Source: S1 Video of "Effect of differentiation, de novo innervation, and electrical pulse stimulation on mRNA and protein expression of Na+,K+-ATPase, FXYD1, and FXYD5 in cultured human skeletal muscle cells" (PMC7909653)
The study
The authors grow primary human skeletal muscle cells (CD56+ fraction, from semitendinosus muscle) into myotubes, either alone or with explants of embryonic day 14 rat spinal cord that can supply motor neurons, and measure expression of sodium pump subunits and their regulators.

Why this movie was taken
It documents the living co-cultures at about 3 weeks. The image looks like colour transmitted light; no fluorescent marker is described, so the yellow-brown tone reports nothing specific. No drug or electrical stimulation is mentioned for this movie. The first and last frames show different fields, so the file probably joins several clips; a printed "d3" in the last one may mean donor 3, but this is not explained. The scale bar is labelled 40 µm. No clock is printed, the real frame interval is not stated, and many frames are repeats.

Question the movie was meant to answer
Do the myotubes show any movement at this age, and if so, where in the field and with what timing?

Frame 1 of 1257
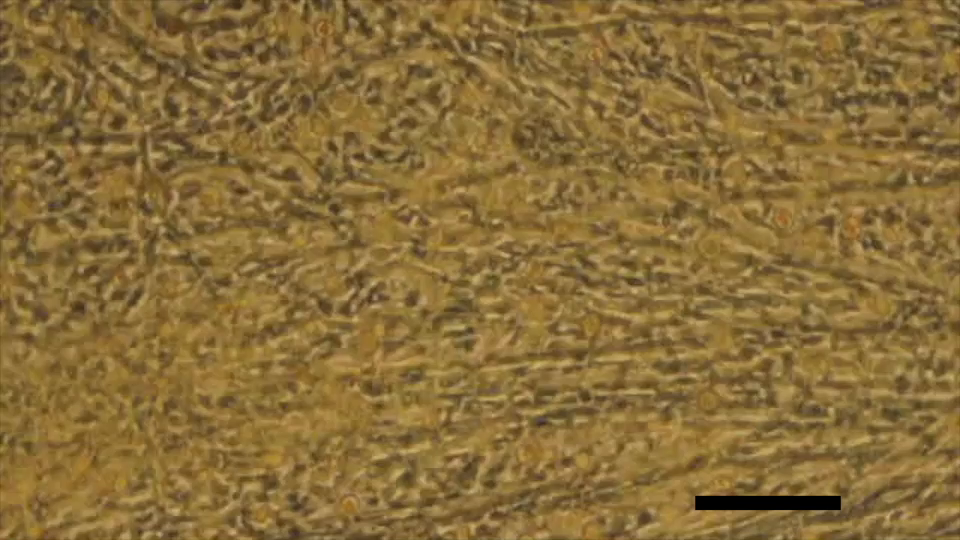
Human myoblasts in this culture have fused into long multinucleated myotubes, and an explant of embryonic rat spinal cord was added so that its motor neurons could grow out and innervate them. From other work, human myotubes grown alone rarely contract spontaneously, whereas in such co-cultures motor axons release acetylcholine onto clustered receptors. The resulting depolarisation makes the sarcoplasmic reticulum release calcium, and actin and myosin shorten the cell; the Na+,K+-ATPase then helps restore the sodium and potassium gradients that repeated firing runs down. With no stimulation mentioned, any twitching here would have to start within the culture, and cells moving in synchrony would suggest a shared neural drive, though mechanical pulling between neighbours could look similar.

At about three weeks the cells form a crowded, continuous layer. Long parallel strands, probably myotubes, run side by side through the centre and toward one side, an alignment that would let them shorten along a common axis. Elsewhere the texture is shorter and swirled, perhaps unfused myoblasts or overlapping cells, with scattered round bodies that may be loosely attached or dying cells. Unlabelled contrast resolves neither striations nor axons or synapses, so innervation is unproven in this field, and a single frame cannot show whether anything is contracting.

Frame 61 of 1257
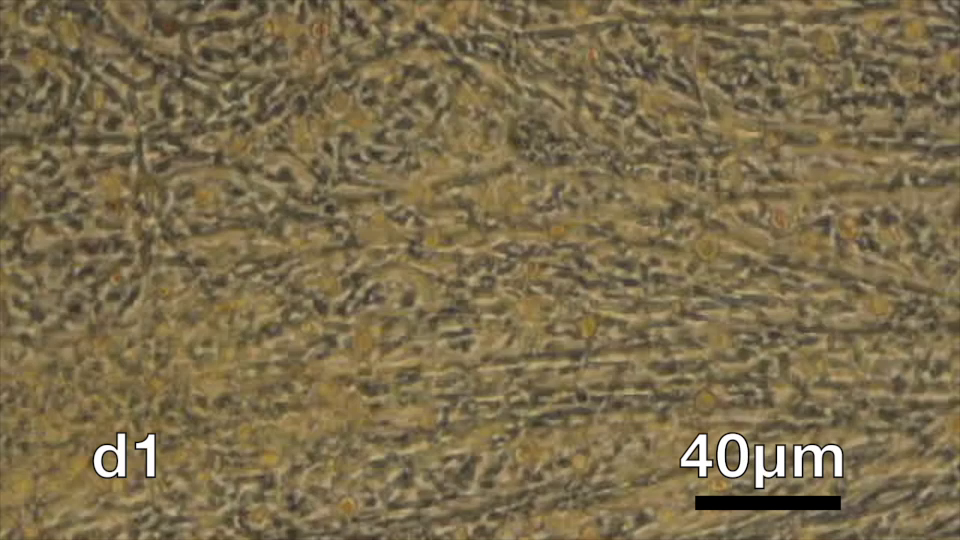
A few myotubes along the lowest edge of the layer give one brief, local twitch, while the rest of the layer stays quiet. Late in the interval these strands are pulled about 3–5 µm along their length toward the more aligned side, then slide back over the next few sampled frames. Their immediate neighbours are dragged 1 µm or less, and the centre, the swirled region and the upper aligned side hold still. Movement this local cannot be stage drift. A brief calcium rise in a small bundle, then calcium reuptake and elastic recoil, would produce it. The shift of up to about 1 µm shared by the whole field in the first frames is better explained by drift, and the overall tone shift by camera adjustment.

Some fibres are therefore excitable and competent to contract, but most are not recruited this time. A motor axon supplying only a small bundle would do this, as would one spontaneously active myotube. Stillness elsewhere does not rule out innervation, because those cells may be resting between bursts.

If the scale bar is right, the round bodies are only about 5–6 µm wide, so fragments or droplets now seem likelier than the whole cells I suggested earlier. The label d1 fits a numbered series, possibly of donors.

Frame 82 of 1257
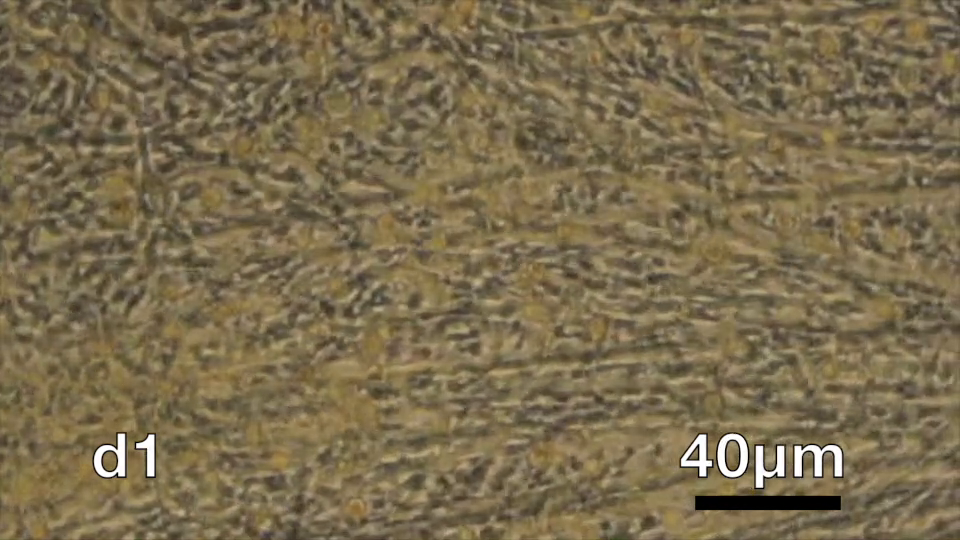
Nearly the whole layer is now pulled twice in quick succession. Structures shift along the strands toward the more aligned side, by about 8–10 µm in the lower strands, 4–6 µm in the centre and 3–4 µm in the swirled region. They fall back most of the way, are pulled out about as far again, and are only partly recovered by this frame. Round bodies at the upper edge of the aligned side move less than about 1 µm, so the tissue between is shortening unevenly, which whole-field drift would not produce.

The rise is quick and the first recovery covers roughly 85–90% of the pull, so calcium was probably mostly taken back into the sarcoplasmic reticulum before it was released again. Both pulls stay near their peak for more than one sampled frame, which could mean several closely spaced action potentials. The passive layer and its attachments probably help restore length.

Recruitment is far wider than in the earlier local twitch of the lowest strands. Neighbouring strands move together, consistent with a shared motor neuron input, but a strong group of active myotubes dragging attached neighbours could look the same, as could spontaneous muscle activity.

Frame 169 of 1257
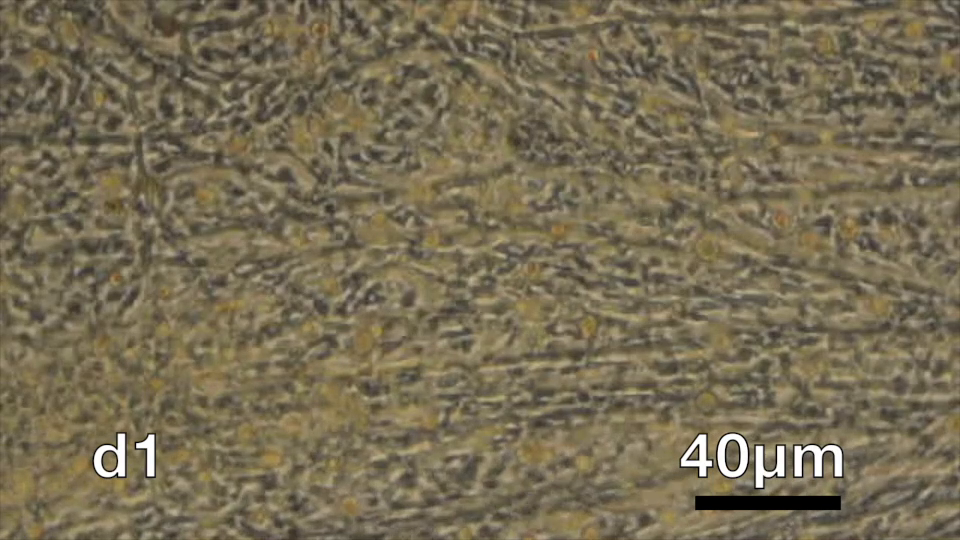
The myotubes finish relaxing early in this interval and then rest. Structures in the centre and lower part of the layer slide back about 2–4 µm along the strands, away from the more aligned side, while round bodies at the upper edge of the aligned side stay almost fixed. This completes the partial recoil seen before. The same strands and bodies then hold their places until the very end, when the lowest strands alone begin to move by less than 1 µm toward the aligned side.

Underneath, excitation has probably stopped for most of the interval, so SERCA pumps return calcium to the sarcoplasmic reticulum, cross-bridges detach, and stretched attachments restore length. The Na+,K+-ATPase would meanwhile help restore the ion gradients, though nothing here measures that. The last stir could be a new contraction starting in the same lower bundle that twitched alone earlier.

Contraction therefore looks intermittent: a short cluster of pulls followed by a pause. Burst firing of spinal motor neurons would explain this, but intrinsic muscle activity is not excluded. Because many frames are repeats, the length of the pause cannot be converted to real time, and very brief twitches could be missed.

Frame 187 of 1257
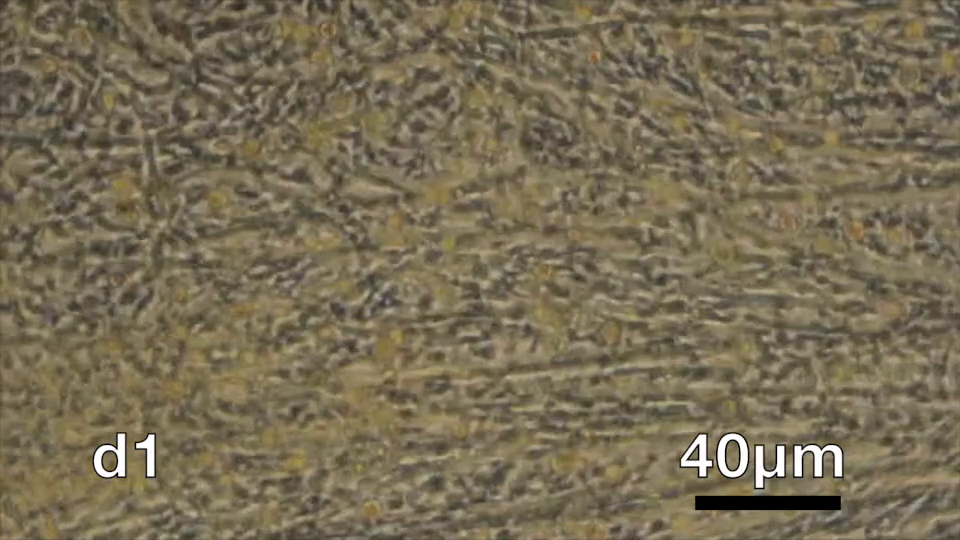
The myotubes end their rest with two separate twitches. Structures are pulled along the strands toward the more aligned side by about 7–10 µm in the lower strands and 4–5 µm in the centre, slide back almost to their resting place, then are pulled out about as far again and are still displaced in this frame. The first pull comes quickly and its recovery takes longer, as expected if calcium release is abrupt while calcium reuptake, cross-bridge detachment and elastic recoil are slower, though repeated frames limit the timing.

Recovery reaches about 90% before the second pull, much as in the earlier pair, although these two twitches are spaced somewhat further apart and the first stays near its peak for less time. Shorter or less closely packed excitation could explain that. The same territory moves in the same direction as before: the swirled region opposite the aligned side shifts only about 3 µm, and bodies at the upper edge of the aligned side barely move. This suggests that the same myotubes are repeatedly recruited and drag attached neighbours. Rhythmic motor neuron firing fits, but intrinsic myotube activity remains possible.

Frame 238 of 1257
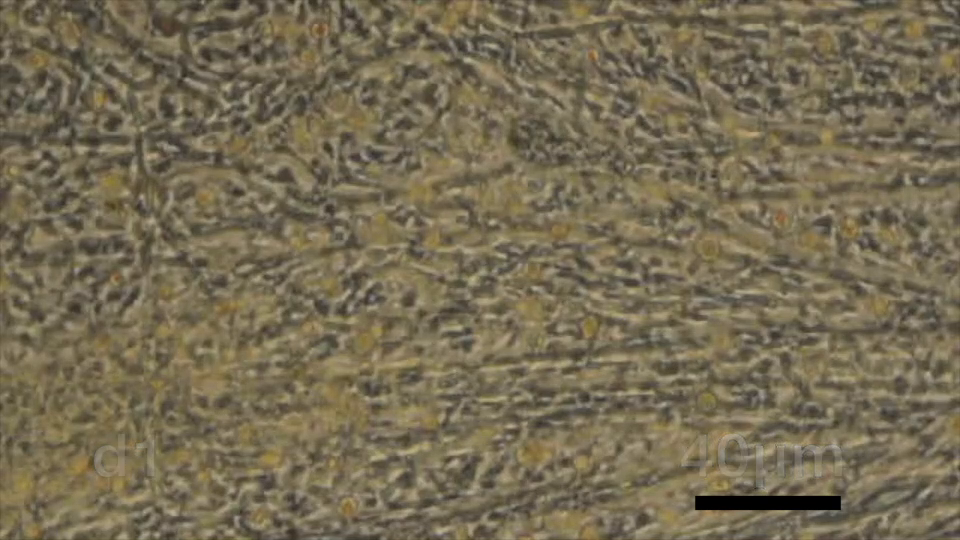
The myotubes relax from the second twitch and return to rest. Structures in the lower half of the layer slide back about 5–9 µm along the strands, those in the swirled region only about 3 µm, and those at the upper edge of the aligned side barely move. Nearly all the recoil occurs early, after which the same bodies stay in place with only a slow settling of about half a micrometre, longest in the lowest strands. This fits cross-bridges detaching as SERCA pumps clear calcium, while stretched neighbours and attachments pull the layer back.

Broad activity has now appeared twice as a pair of pulls followed by a pause, in addition to the single local twitch of the lowest strands at the start. Grouped firing of spinal motor neurons would produce such episodes, but spontaneously active myotubes could too, and two episodes are too few to establish a rhythm. The d1 label is fading, so this clip may be ending, which would leave the full length of the pause unknown.

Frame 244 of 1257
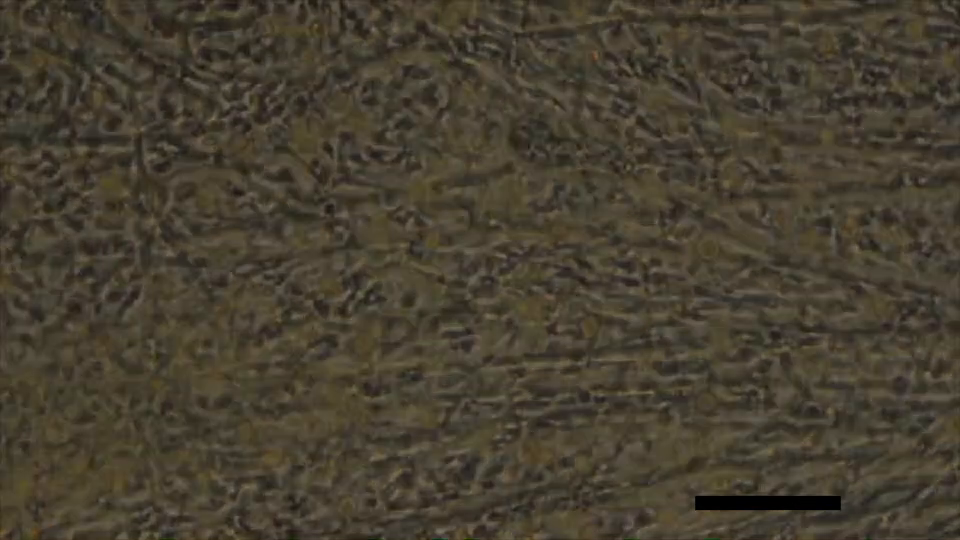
The myotubes stay relaxed as this clip ends: round bodies among the parallel strands in the lower half, which earlier moved several micrometres with each pull, now keep their places beside the same strands. The darkening is an editing fade across the whole field, so it says nothing about the cells.

Holding still at this position suggests that the recoil is complete and that little active tension remains, probably because cytosolic calcium is back near its resting level. The pause is cut off by the edit, so neither its length nor a regular rhythm can be judged. In this field, then, the evidence is one local twitch of the lowest strands, followed by two paired episodes of contraction over most of the layer, each followed by rest. Whether motor neurons or the myotubes themselves started them remains open. If another field follows, it should be read as a separate sample, not as a continuation of this pause.

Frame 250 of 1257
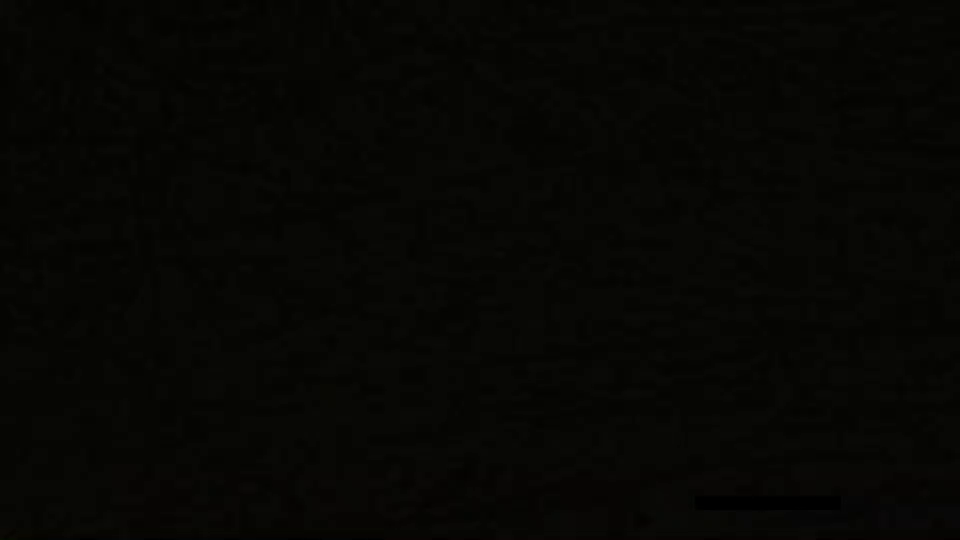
The myotubes show no further pull for as long as they can be followed: early in this interval, the parallel strands and the round bodies among them still lie where they rested after the second pair of twitches. The clip then fades almost to black, and even brightened, the current frame keeps only the coarse texture of the layer, too little to reveal a shift of a few micrometres. The lost contrast is an editing fade and does not mean the cells have detached or died.

The last readable state is therefore relaxed muscle, probably with cytosolic calcium low and few cross-bridges attached. It adds nothing about whether motor neurons or the myotubes themselves started the earlier pulls, and a twitch during the darkest part would go unseen.

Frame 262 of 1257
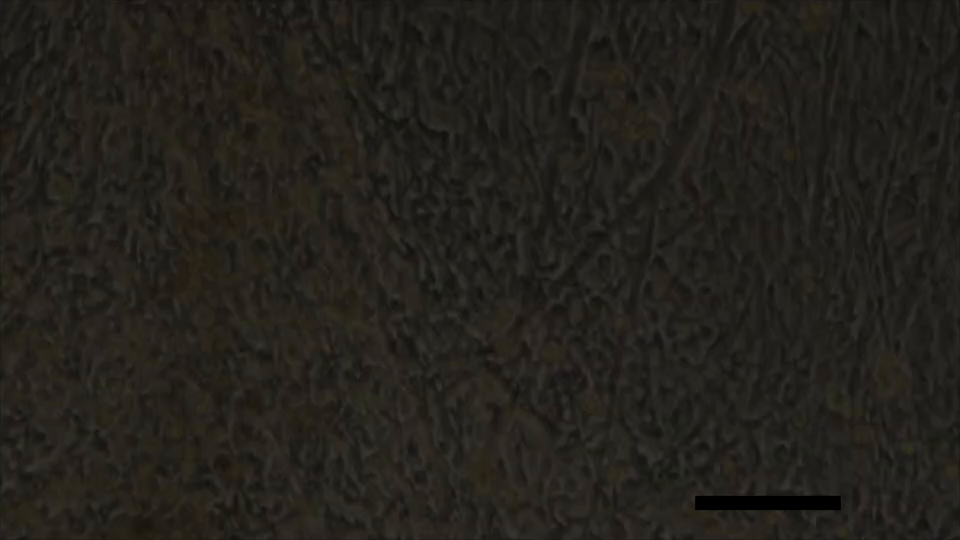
A different part of the co-culture, or a different culture, now comes into view, so this begins a new sample and does not continue the earlier pause. Several long, smooth strands, probably myotubes, cross the upper centre at different angles and converge near the middle, while finer strands run side by side along one flank. Opposite them lies a dense, short-textured zone, perhaps layered myoblasts or fibroblast-like cells. Strands at several angles would pull on one another obliquely, so any contraction here could displace neighbours in more than one direction, unlike the single axis in the first field.

By the scale bar, the thickest strands are only about 6 µm wide, narrow for human myotubes. They may be thin myotubes or neurite bundles, or the bar may be wrong, which would also weaken my size-based reading of the round bodies as fragments.

With only one readable frame, neither contraction nor rest can be judged yet.

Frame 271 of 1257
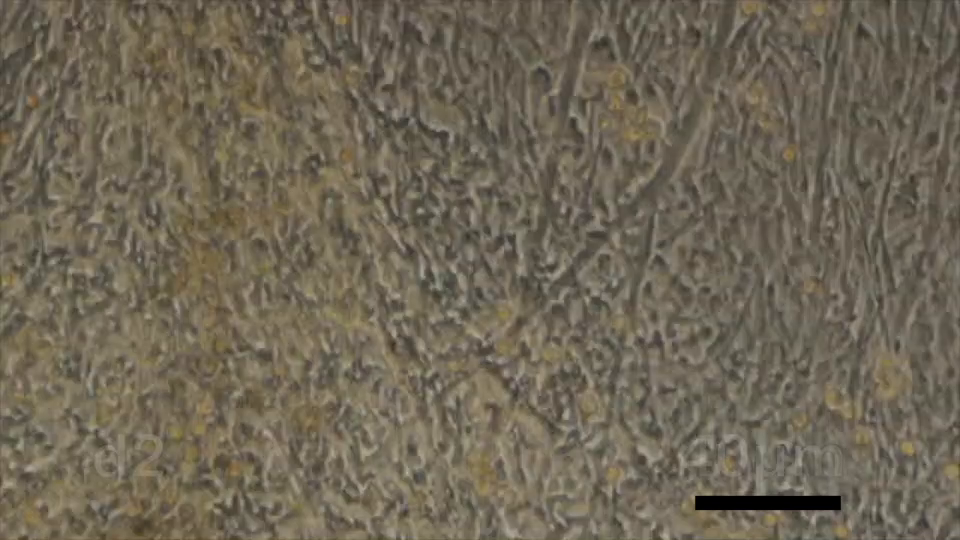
A small group of cells in this second field appears to be easing out of a weak pull as the layer comes into view. In the dense zone below the point where the thick strands meet, structures shift by roughly half a micrometre toward that meeting point, then slide back by this frame. The parallel strands along the flank and the far side of the dense zone hold their places to within about a tenth of a micrometre, so stage drift does not explain it. The brightening is an editing fade and does not report cell activity, though low light makes this first movement less certain.

A brief calcium rise in one or a few myotubes buried among other cells, followed by SERCA uptake, could cause so small a tug. The rest of the layer may be resting between bouts or may lack effective motor input, and this interval is too short to choose between those.

The emerging d2 label supports reading this as a separate sample in a numbered series, possibly a second donor, so its behaviour will test whether contraction recurs beyond the first field.

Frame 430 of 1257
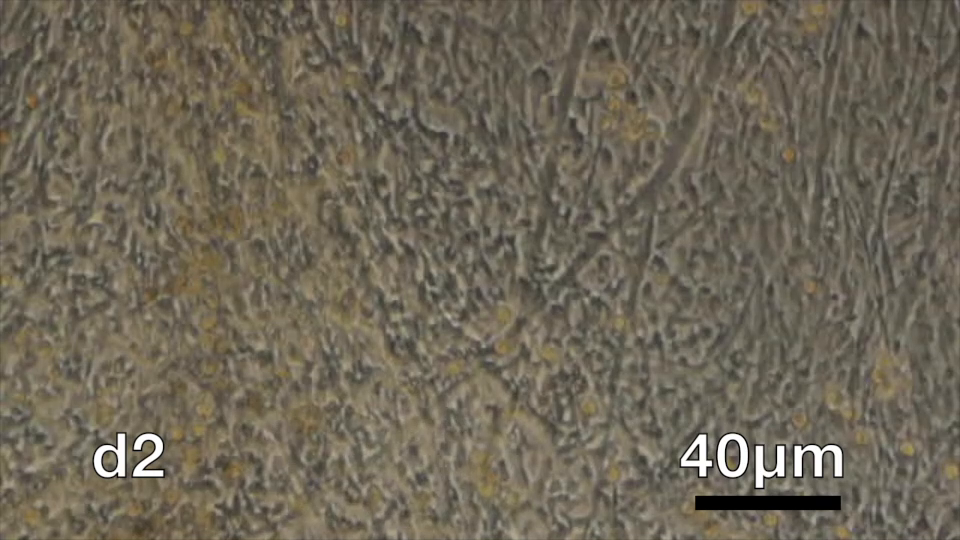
Myotubes in this second layer contract weakly, locally and repeatedly. At least six or seven times, cells in the dense zone below the meeting point of the thick strands are tugged about 0.5–1 µm toward it and return within a few sampled frames. The layer is then still for a while, and another tug may be starting in this frame. The parallel strands along the flank hold their places to within about a tenth of a micrometre, so neither stage drift nor a focus change can explain this.

The tugs do not all involve the same cells. In some, the broad dense zone slides obliquely and the thicker strand beyond the meeting point moves with it. In at least one, a narrow V-shaped band moves instead, one arm following cells that run away obliquely on the opposite side. Separate groups of myotubes are therefore probably active at different times, each shortening as calcium rises and lengthening as SERCA clears it. In co-cultures of this kind, groups that contract together at their own frequency are called contracting units [PMC6151842].

The small size suggests that few fibres are recruited, or that they pull against a stiff, attached layer. The quiet flank may lack effective input or be mechanically uncoupled; the trigger, neural or intrinsic, is not shown.

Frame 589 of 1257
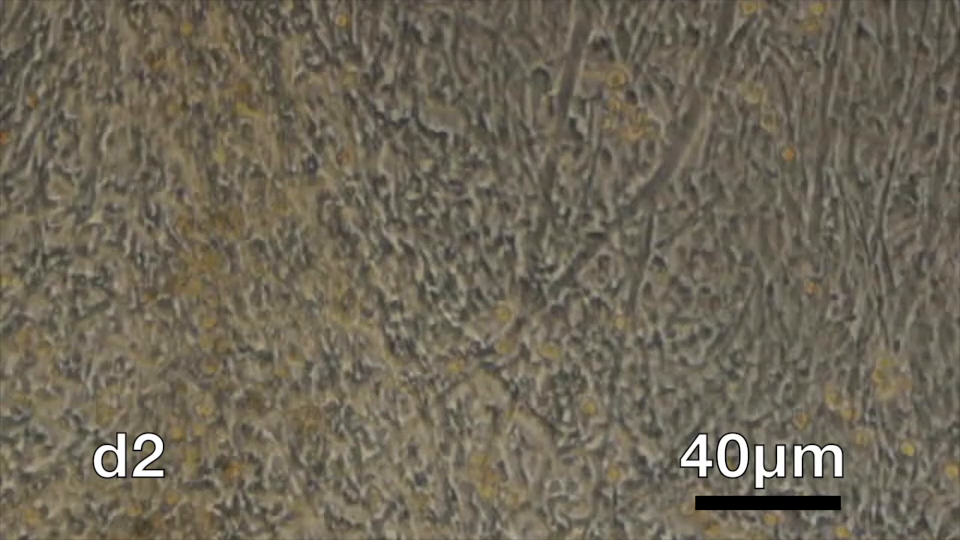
The myotubes in this second field keep twitching weakly. About eight to ten times, cells in the dense zone below the convergence are tugged toward it and return, mostly by 0.5–1 µm and by as much as about 1.5 µm in the two strongest. The parallel strands along the flank stay within about a tenth of a micrometre throughout. The tugs are brief, and the cells return to nearly the same resting place, which argues against sustained contracture, detachment or slow drift.

Different tugs again move different cells. Some draw the wide dense zone obliquely together with the thicker strand, whereas others move only a narrow band running up toward a thinner strand. Two or more small groups of myotubes are therefore probably excited at different times, and the strongest tugs may be moments when both act together. Separate motor axons would do this, but independent, spontaneously active myotubes could too.

Abrupt calcium release and quick reuptake would explain the short time course. Compared with the pulls of several micrometres in the first field, fewer myotubes may be recruited here, or their force may be poorly transmitted through a stiff, attached layer. The spacing is irregular, and repeated frames prevent any conversion to a rate.

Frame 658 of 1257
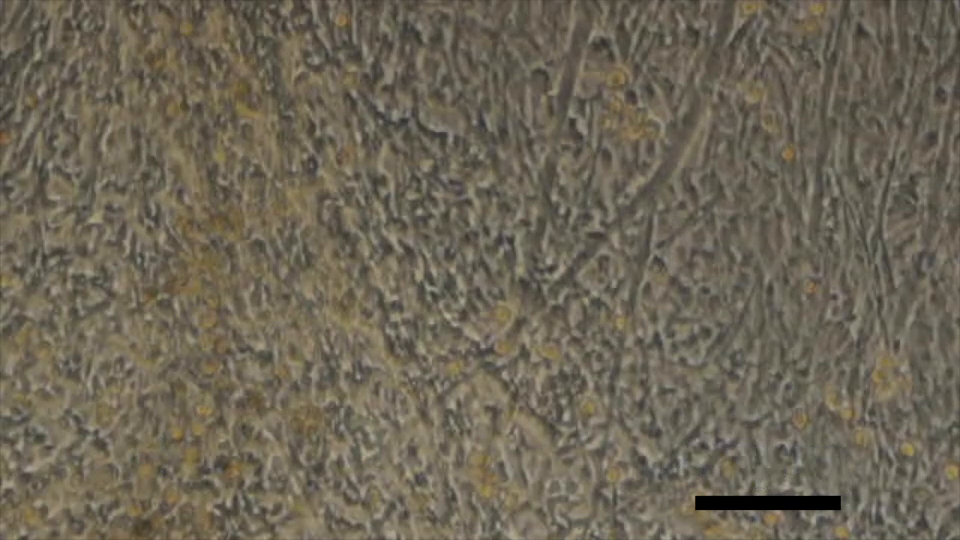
The myotubes in this second field make two more weak twitches early in this interval and then fall quiet. Cells in the dense zone below the convergence are tugged about half a micrometre toward it, return, are tugged again, and then hold their places to the end. The two tugs differ: the first mainly moves the narrow band near the thinner strand, while the second shifts the broader dense zone sideways more, so they probably arise in different groups of myotubes. The parallel strands along the flank keep their positions to within about a tenth of a micrometre.

With the tugs over, these cells probably carry little active tension, with cytosolic calcium low and few cross-bridges attached. The quiet stretch is the longest in this field so far, which would fit motor neurons falling silent between bouts or excitable myotubes pausing on their own. The steady final arrangement argues against sustained contracture or detachment. The removed labels suggest this clip is about to end.

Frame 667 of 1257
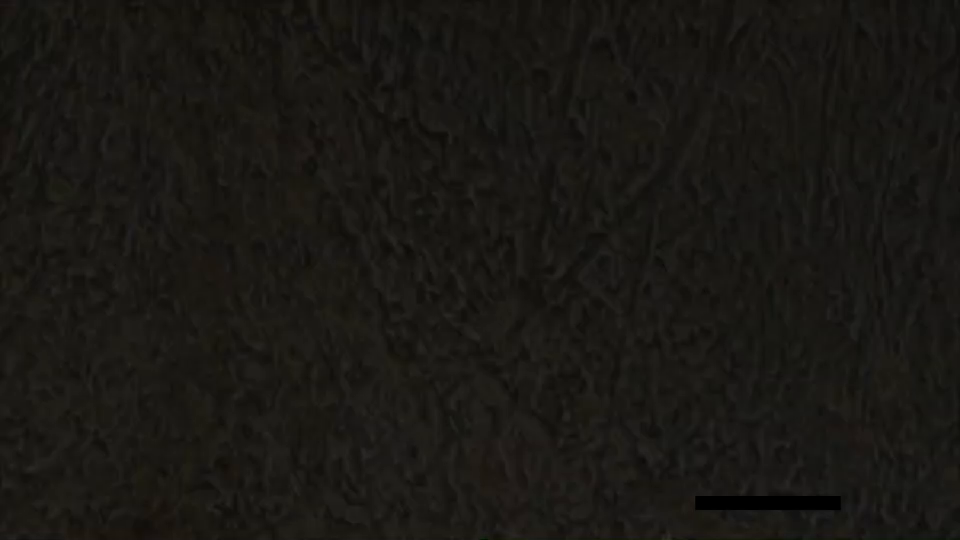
The myotubes in this second field show no pull while the layer can still be followed. The converging thick strands, the parallel strands along the flank and the round body beside the convergence keep their relative positions as the clip fades. The fade is an editing effect, so the vanishing bodies and coarser texture do not mean that cells have lysed or detached, and small movements in the darkest part would go unseen.

The last readable state is therefore a layer with little transmitted tension, probably with few cross-bridges cycling. This field ends at rest after many brief tugs of about 0.5–1.5 µm confined to the dense zone and converging strands, much weaker than the two paired episodes in the first field. The vigour of contraction thus seems to vary between samples, perhaps with the extent of innervation, myotube maturity, stiffness of the layer or distance from the explant, none of which is visible here.

